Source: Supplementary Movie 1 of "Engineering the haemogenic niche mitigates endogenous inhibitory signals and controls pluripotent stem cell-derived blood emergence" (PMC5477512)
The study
The authors differentiate human pluripotent stem cells into haemogenic endothelial (HE) cells, the endothelial type that can produce blood cells. They seed these on printed spots of extracellular matrix of set diameter and spacing, and test how this geometry affects blood cell formation in culture.

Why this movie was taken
It is part of live imaging that compares small and large colonies. This file is the small pattern: spots 150 µm across, centres 500 µm apart. Day 8 HE cells were left to attach for 6–12 h, washed, then kept up to 5 days in medium with blood-inducing cytokines. Greyscale brightfield/phase contrast, one panel, 10x objective. Per the methods, phase images were taken every 20 min; PE-labelled anti-CD45 antibody (blood cell marker) was in the medium and fluorescence was taken every 2 h. Whether fluorescence is shown in this file is unsure; the two frames checked are greyscale. No clock or scale bar is visible in them. The exact stem cell line is not stated.

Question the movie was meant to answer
Do blood cells appear from a small colony, and if so, when and where in it?

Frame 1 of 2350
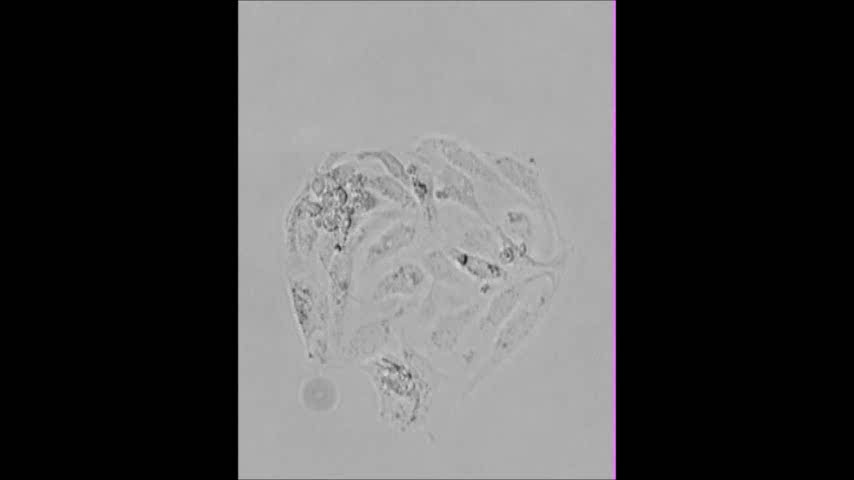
Haemogenic endothelial cells are flat, adherent cells that can leave the endothelial programme and become blood. In embryos and other cultures, RUNX1 drives this endothelial-to-haematopoietic transition: a cell loosens its junctions and matrix contacts, rounds up, detaches and gains CD45. Here the cells sit on a 150 µm matrix island in blood-inducing cytokines. The island limits their number and spread, and so their mechanical tension and local secreted signals, and the experiment asks whether so small a group can still make blood, and where.

At the start the colony is still mainly an adherent endothelial-like sheet. Perhaps twenty thin, spindle to polygonal cells lie close together, and those at the rim curve along its edge, as expected if cells can grip only the printed matrix. Several contain dark granules or vacuoles, perhaps a sign of stress after replating. One flank already carries a clump of small, rounded, refractile bodies. These could be early blood cells, but dying cells or unspread cells left from seeding are at least as likely this early. The blurred disc just outside the colony is probably a floating cell or debris out of focus. The image shows transmitted light only, so CD45 cannot be read and its absence says nothing; blood identity would have to be inferred from shape, motility and proliferation.

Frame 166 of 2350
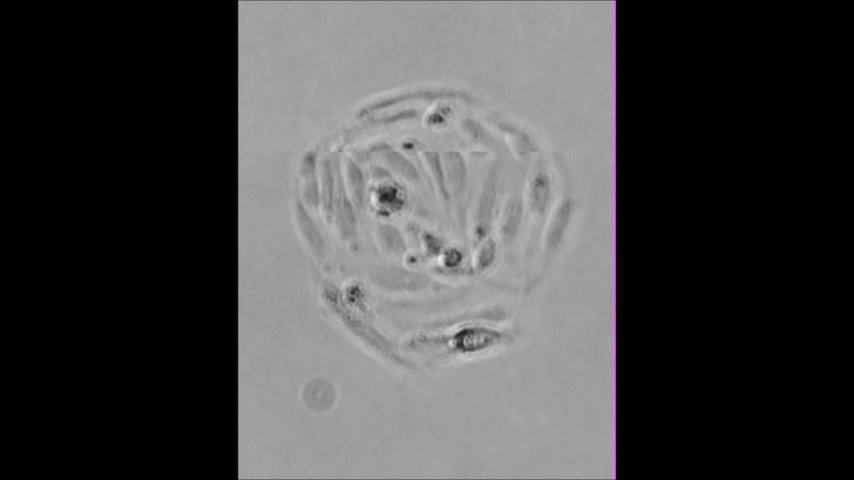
The endothelial-like cells are reorganising into an evenly filled disc of about the same width as before, rather than visibly releasing blood. Rim cells have stretched along the colony's circumference, while inner cells pack into side-by-side spindles. This is what actomyosin tension does in confined sheets elsewhere: cells that cannot grip beyond the matrix align with its boundary, and junctions pull the layer together. Some of the sharper cell outlines come from a focus change. The granular cell that protruded past the rim drew in its spread body, became a thick, refractile spindle and slid along the edge, briefly rounding up before elongating again, so rounding alone is not commitment to blood.

The early clump broke up into scattered round bodies over the sheet. The dark, ragged ones look more like dying cells or debris clusters; a few smoother ones could be early blood cells, but they do not visibly multiply. The blurred disc has not moved at all, so it is probably an optical artefact, not a floating cell.

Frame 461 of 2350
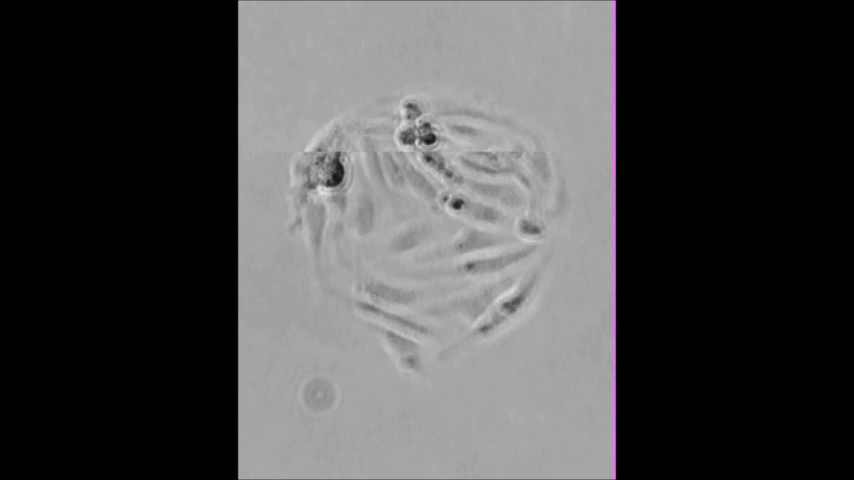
The endothelial-like sheet stays attached but is highly mobile: its cells keep swapping neighbours inside the matrix boundary. The inner spindles swing from radial to roughly parallel rows and then into a fan, so the packing described earlier was transient. Confined endothelial and epithelial sheets often rotate as one body (PMC4686989), but this one does not: the large granular cell travels one way round the rim while a smaller rounded cell on the opposite side travels the other way, and the sheet's net turning is slow. Rim cells still curve along the border, though the lower edge has pulled into a point, probably because a few stretched cells bear the tension there.

The large granular cell rounds up again and moves along the rim from the bottom to the upper left, ending against a ragged granular cell. Its rounding without visible release again fits reversible adhesion, or stress, better than blood commitment. Smaller round bodies shift across the sheet and gather as a trio near the top just as a ragged group leaves the right rim, so clustering explains them better than division. Their number shows no clear, sustained rise, so blood formation remains unproven.

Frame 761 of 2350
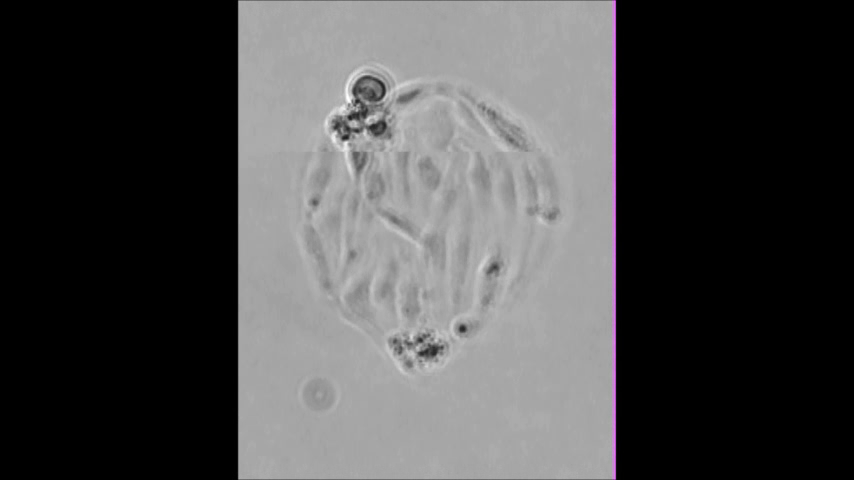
The colony now carries large, detached-looking spheres, but they trace back to a stressed rim cell rather than to a newly released blood cell. The granular cell at the upper left flattens, rounds up again and slides on to the upper rim, where it is the dark body that bulges up. Three smooth, sharply outlined spheres, roughly 15–20 µm wide, then form at that place; whether it divided or joined rounding neighbours is hidden by the image seam. Their haloes suggest that they sit above the sheet, as cells losing matrix grip would, yet swollen dying cells fit too. Instead of multiplying, they drop to two and then to one clear sphere beside ragged fragments.

Below them, one flat sheet cell with a dense dark spot contracts over about two hours into a small refractile ball, then splits into two touching bodies and passes behind the seam. This is a local rounding event, but division, apoptotic breakup and the transition to blood all remain open.

A compact granular ball also appears just beyond the lower tip and breaks into a broad cluster, probably a dying cell. That tip had smoothed out before re-forming, so it is not a fixed tension point. The sheet persists, its spindles turning from crosswise rows to mostly lengthwise ones.

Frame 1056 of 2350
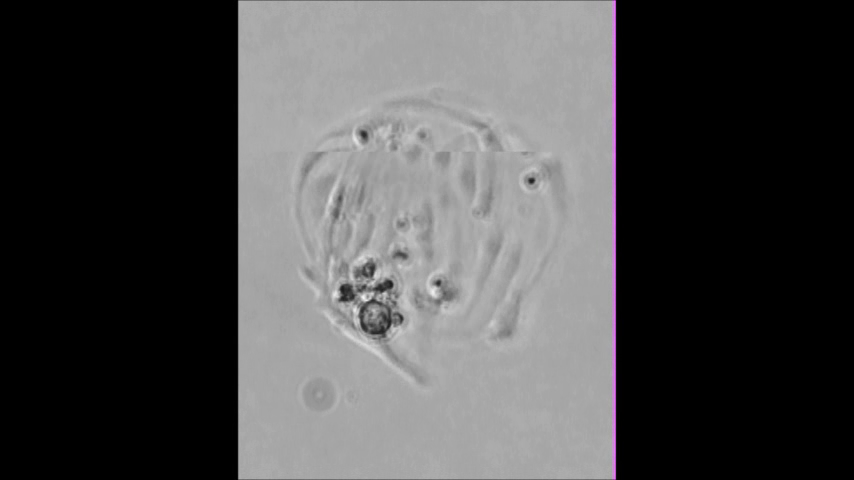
The colony is shifting dead or dying material around on a still-living sheet rather than building up a blood population. A large, smooth sphere, probably the one left earlier, stays bound to dark fragments and travels with them from the upper rim, across the sheet, to the lower left. It is lost among fragments and at the image seam midway, so continuity is likely but unproven. It neither visibly divides nor leaves its debris, which fits a swollen dying cell carried by the motile cells beneath better than a self-propelled blood cell.

The granular cluster at the lower tip breaks up, and similar fragments then appear along both flanks. That spread, with the sphere's path, weakens the idea of one coherent rotation. The spindles fan toward the tip, then the lower margin opens, leaving one stretched cell projecting there, perhaps because neighbours lost their grip. Several small, haloed bodies end up scattered over the sheet; they could be early blood cells or apoptotic bodies, and no CD45 signal is evident.

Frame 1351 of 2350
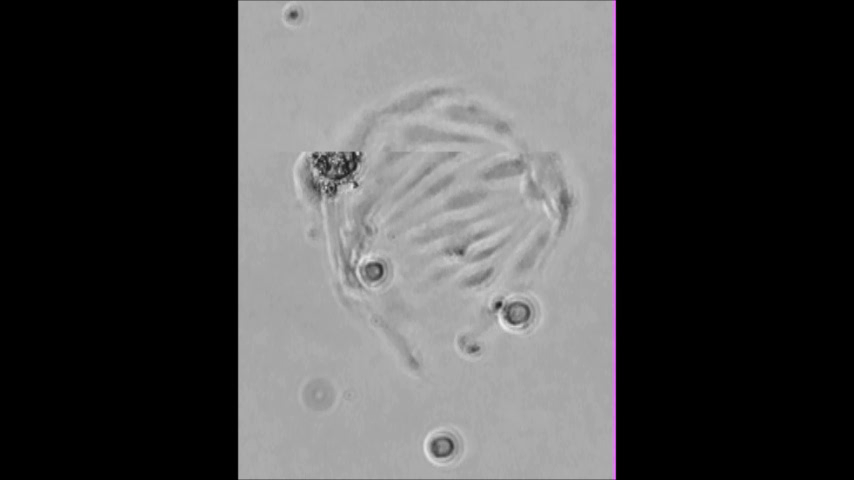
The colony acquires its best blood-cell candidates so far, and at least two of the three come to it already rounded. The first smooth, crisply haloed sphere appears abruptly just outside the lower right rim, beside edge cells that had been folding and pulling back; a local origin is possible there, but no cell is seen rounding up. A second appears outside the lower margin and is on the sheet about twenty minutes later. The first does not shrink as the second arrives, so they are not daughters of a division. A third lies well outside the colony at the end. At roughly 11–13 µm they are smaller and cleaner than the swollen sphere, and fit rounded early blood cells without firm matrix grip. Entry from the surroundings, perhaps from neighbouring spots, therefore explains them better than release from this sheet.

The large sphere keeps its smooth outline as it moves up the left rim with its fragments, until debris and the image seam cover it. The living spindles swing from lengthwise to oblique, then converge on the right rim, probably following tension there, while the lower-left spot becomes sparsely covered except for stretched edge cells.

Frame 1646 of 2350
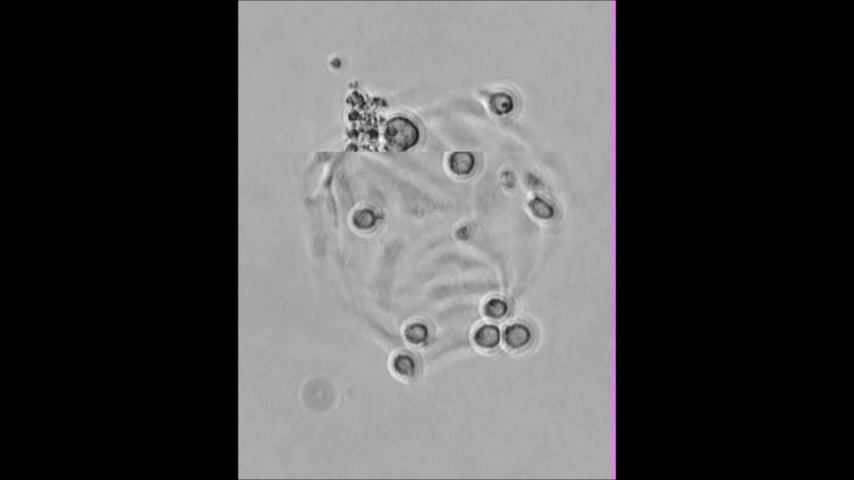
The small colony now carries a growing population of round, blood-like cells, built by both arrival and division. The sphere outside reaches the lower tip within about twenty minutes, and a fourth, already full-sized, appears at the left rim while its neighbours keep their size. Then three of these four divide within about an hour and a half: each large cell, about 14 µm across, is replaced from one image to the next by two touching cells of about 10 µm, which later grow. That takes four to seven, and dying cells would not do it, so proliferation now favours early haematopoietic progenitors. An eighth and a ninth appear along the right side without any neighbour halving, so they probably arrived too. No flat cell is seen rounding up to make any of them.

The cells gather first along the lower margin, then disperse to the upper right. Some become angular or extend a small process, suggesting active crawling over the sheet. Beneath them, the endothelial spindles lose their convergence on the right rim and look sparser, perhaps through flattening or cell loss.

The large sphere stays smooth beside spreading fragments. It could be a swollen dying cell or, more speculatively, a phagocyte.

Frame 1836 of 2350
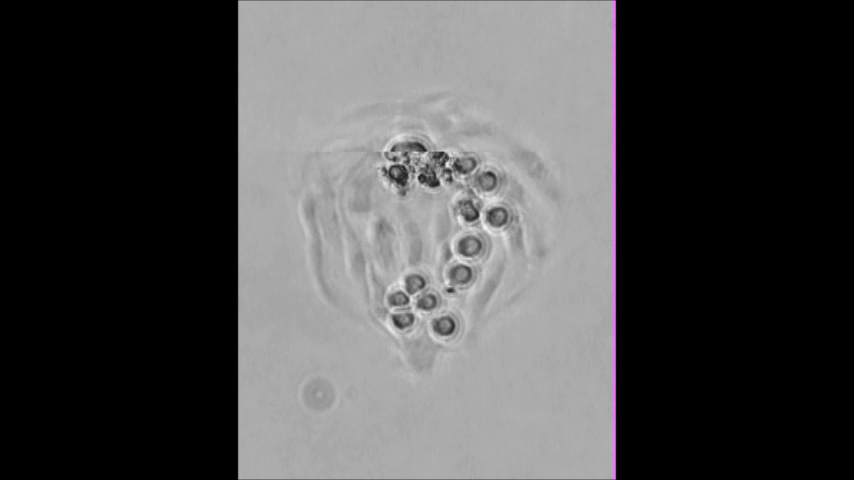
The round, blood-like cells keep dividing, but losses into the debris mass nearly cancel the gain. At the upper rim, on the right flank and at the top, large cells of about 14–15 µm are each replaced from one image to the next by two touching cells of about 10–11 µm. Late on, two large neighbours at the lower margin do the same in successive images, leaving a cluster of four small ones. These rapid one-for-two replacements are strong evidence of progenitor division. Meanwhile one of the earliest spheres turns dark and ragged and joins the debris mass, and a cell beside the large sphere probably becomes granular too. The total therefore hovers near ten, then reaches only eleven or twelve.

The cells spread from the lower margin up the right flank, then draw inward into a chain. Some become angular where they touch, so active crawling and cell contact probably shape the group, with drift contributing; local cues from the endothelial cells are possible.

The spindles beneath turn from crosswise arcs to lengthwise rows and the lower tip re-forms, so their earlier sparseness probably reflected flattening more than cell loss. The large sphere moves along the upper rim with its fragments, still without visible division.

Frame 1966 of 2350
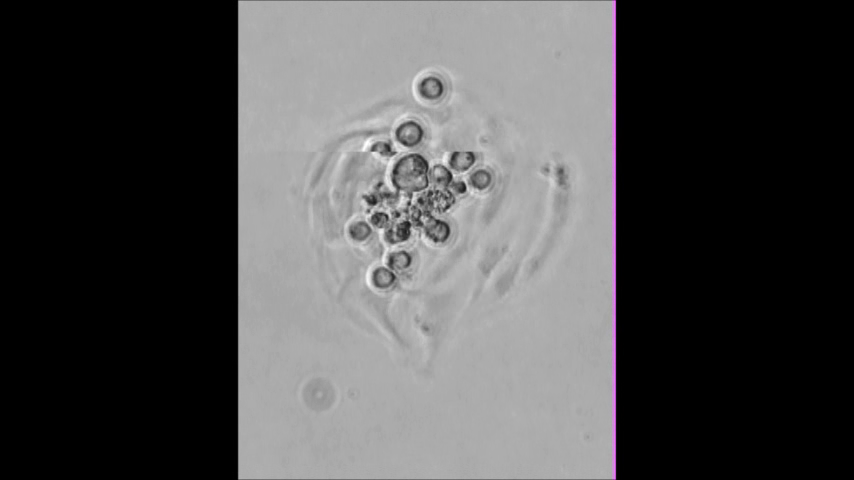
The round, blood-like cells are now moving and clustering more than expanding. Their number stays near ten to twelve, so any new divisions are probably balanced by death or departure, and the earlier growth has not clearly continued. The four small cells by the lower margin separate, and most round cells end up around the debris mass as it moves from the upper rim toward the colony's centre. One turns teardrop-shaped and others extend short processes, which supports active crawling; adhesion to debris and motion of the sheet could also gather them. A large cell appears abruptly beyond the upper rim while none goes missing from the open sheet, so it may have arrived from elsewhere or come from behind the image seam. A second of equal size joins it, similar cells then appear back at the edge, and one moves outside again at the end, so the colony's border is open to these cells in both directions.

Dark, granular round bodies within the mass suggest that some are dying. The large sphere re-emerges notched, with granular contents, fitting either a swollen dying cell or a phagocyte. The spindles beneath become oblique but persist.

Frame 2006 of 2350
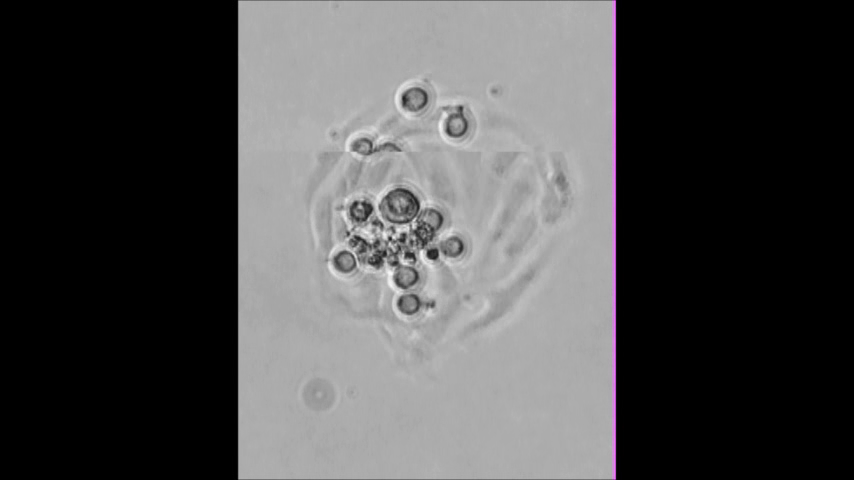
The round, blood-like cells are being redistributed rather than multiplying, while some material in the colony is dying. Their number stays around nine to eleven, given overlap and the image seam, so growth still looks stalled or offset by loss. Most keep touching the debris mass and shift with it and the large sphere toward the lower left, which suggests adhesion to it or shared transport by the motile sheet. After three cells crowd its right side, one fewer is left there as another appears near the upper rim, so it probably detached and crawled or drifted away.

Small, dark, compact bodies appear around the mass, as apoptotic condensation would produce. A coarse granular round body stands clear on its left late on, probably a stressed or dying cell.

The large sphere loses its notch, briefly tapers, then rounds up, with curved internal outlines. That fits vacuoles or engulfed material in a phagocyte, but a swollen, deformable dying cell remains possible. The endothelial spindles persist obliquely on the right. No CD45 signal is evident.

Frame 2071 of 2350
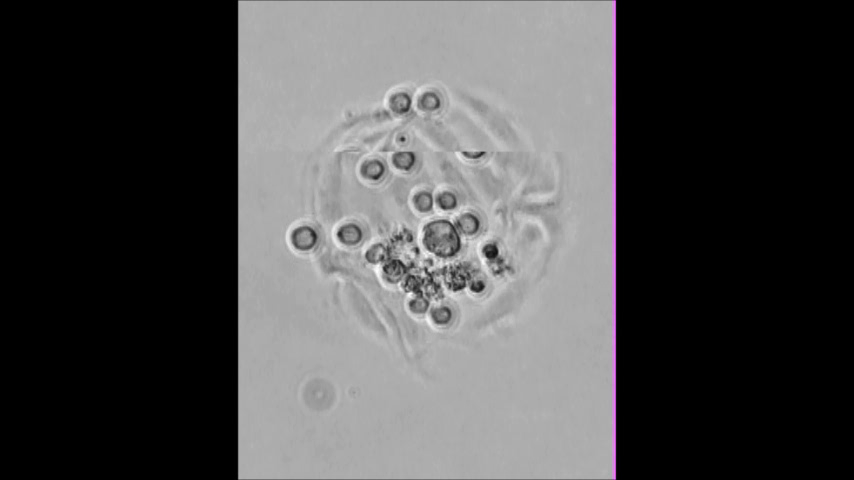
The round, blood-like cells have resumed multiplying while death continues beside them. Their number rises from about nine to twelve or thirteen, allowing for overlap and the seam, so the earlier stall was a pause rather than exhaustion. Beyond the upper rim, a single cell is replaced by two smaller touching ones; later a close pair of small cells appears above the large sphere where one larger cell had been. Both fit division, though neither split is caught. This supports proliferating haematopoietic progenitors, but no CD45 signal is evident.

Several cells leave the debris mass and disperse over the upper sheet and past the left rim, so adhesion to the mass is reversible. The mass spreads into an arc containing dark, condensed bodies, and a ragged cell at its right trails fragments, probably dying.

The large sphere becomes angular and coarsely granular without dividing, so dying cell and phagocyte both remain open. Beneath, the endothelial sheet persists, its folds converging again on the right rim and a stretched cell running to the lower tip, as shifting tension would produce.

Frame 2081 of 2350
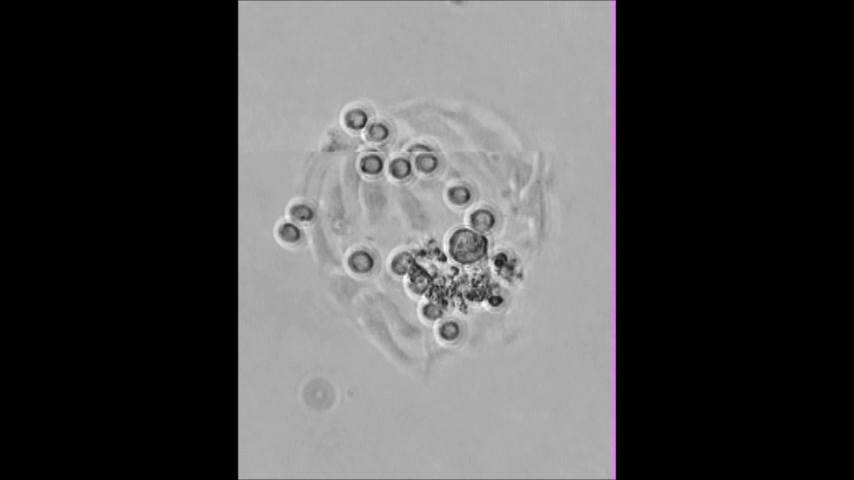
One of the round, blood-like cells divides, giving the clearest evidence so far of a proliferating progenitor. The large single cell just beyond the left rim stays whole at first, then two clearly smaller touching cells sit in its place. The split itself is not caught, but the isolated position makes a chance arrival unlikely. No CD45 signal is evident, so blood identity is still inferred. The total is about thirteen or fourteen, since the seam may duplicate one cell.

The recent small pair above the large sphere, probably sisters, stays together and moves toward the upper right, then separates. One cell seems to join others in a row below the upper rim, so these cells probably crawl apart after division.

The debris mass draws together and shifts rightward with the large sphere, which rounds up but does not divide. At its right, the ragged cell now holds two dark bodies, as apoptotic fragmentation would give. The sheet's folds at the right rim relax, and its spindles again lie more lengthwise, so that tension was transient.

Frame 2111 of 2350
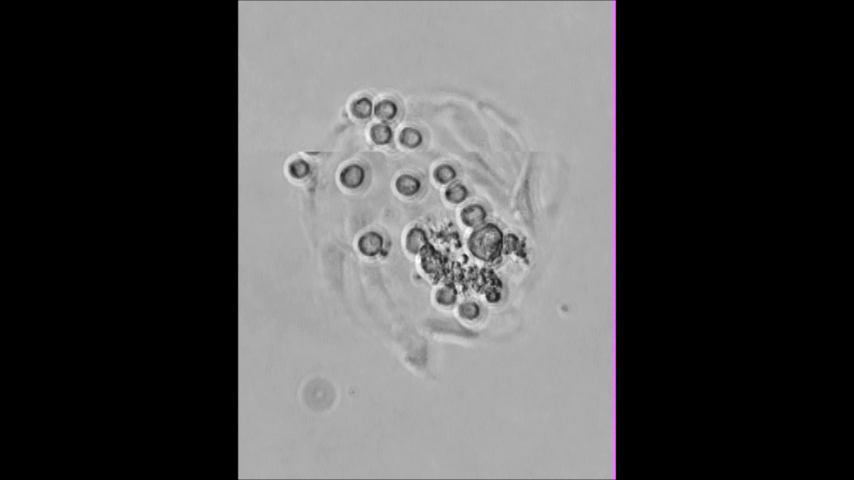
The round, blood-like cells now mostly hold together and move over the sheet, perhaps adding one. About fourteen or fifteen are visible against thirteen or fourteen before, but the group below the upper rim crosses the image seam, so the gain could be a cell that had been hidden there. The recent sisters at the left rim travel upward side by side, and then only one stays clear, its partner probably lost at the seam rather than dead. Others string into a chain leading to the large sphere; one of them separates from it and then touches it again, as weak, reversible adhesion would allow. No CD45 signal is evident.

The large sphere turns angular, tapers and becomes oval, while the ragged, fragmenting cell comes to lie against it. A phagocyte would do this, but no uptake is visible, and passive sticking to a dying cell remains possible.

The endothelial spindles again slant toward the right rim, and one lies crosswise at the lower margin, so the sheet is still remodelling.

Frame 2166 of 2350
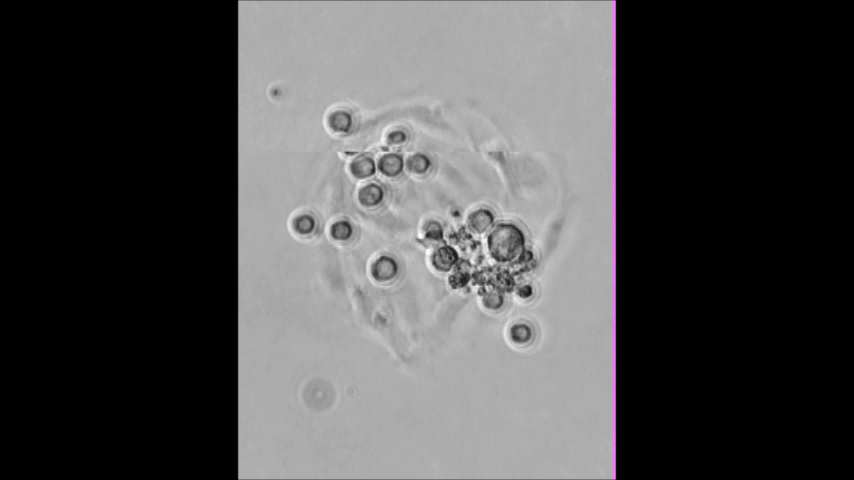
The round, blood-like cells spend this interval rearranging, not multiplying. They number about thirteen to fifteen throughout, allowing for the seam. Two cells break from the chain at the large sphere and join the loose upper group. Two touching cells are again visible at the left rim, supporting the idea that the missing sister was merely hidden; they then separate but stay neighbours. Below the debris mass, one cell moves to the lower margin, returns to the mass, then leaves again. Such individual reversals fit crawling with weak adhesion, though drift may help. No CD45 signal is evident.

In the endothelial sheet, the cell at the lower tip swells into a pale, rounded body and then disappears, leaving a thin point. Detachment or death is likely; it yields no traceable blood-like cell. A dark clump appears beside it, perhaps its remains.

The large sphere rounds up smoothly, with the ragged cell still stuck alongside and no uptake visible, so phagocytosis gains no support.

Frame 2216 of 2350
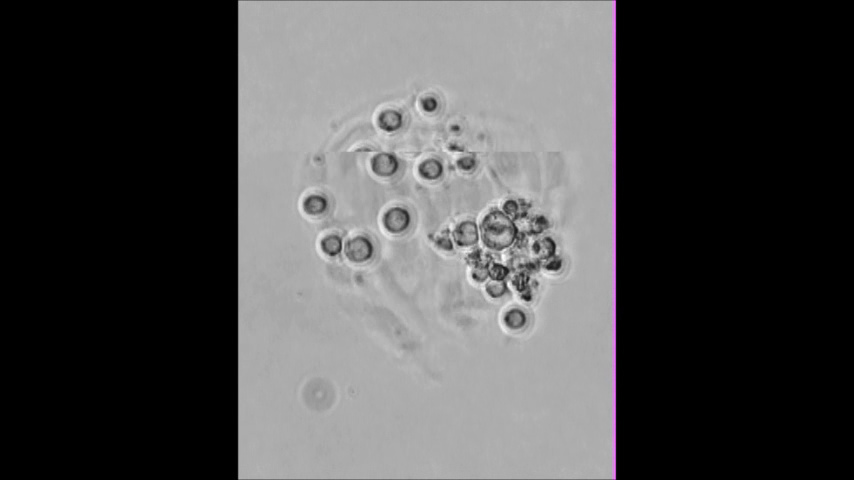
The round, blood-like cells keep rearranging without a clear net gain: about fourteen remain, allowing for overlap and the seam. The crowded upper group loosens and spreads along the upper rim, while the large cell left of the debris mass joins the two at the left rim in a short row, from which one then separates. Weak adhesion combined with crawling fits these brief contacts. No CD45 signal is evident.

Death continues nearby. Small dark bodies appear beside the upper cells, probably apoptotic fragments, although drifting debris is also passing through. The mass spreads into a ragged ring and then draws together, with several vacuolated or granular cells in it.

The large sphere develops sharper curved contours inside that persist to the end. These could be large vacuoles or engulfed material, reopening the phagocyte idea, but no uptake is visible and a swollen dying cell would also vacuolate.

At the lower margin a stretched endothelial cell again reaches the tip, so the sheet can still re-cover or re-tension the edge after the earlier loss.

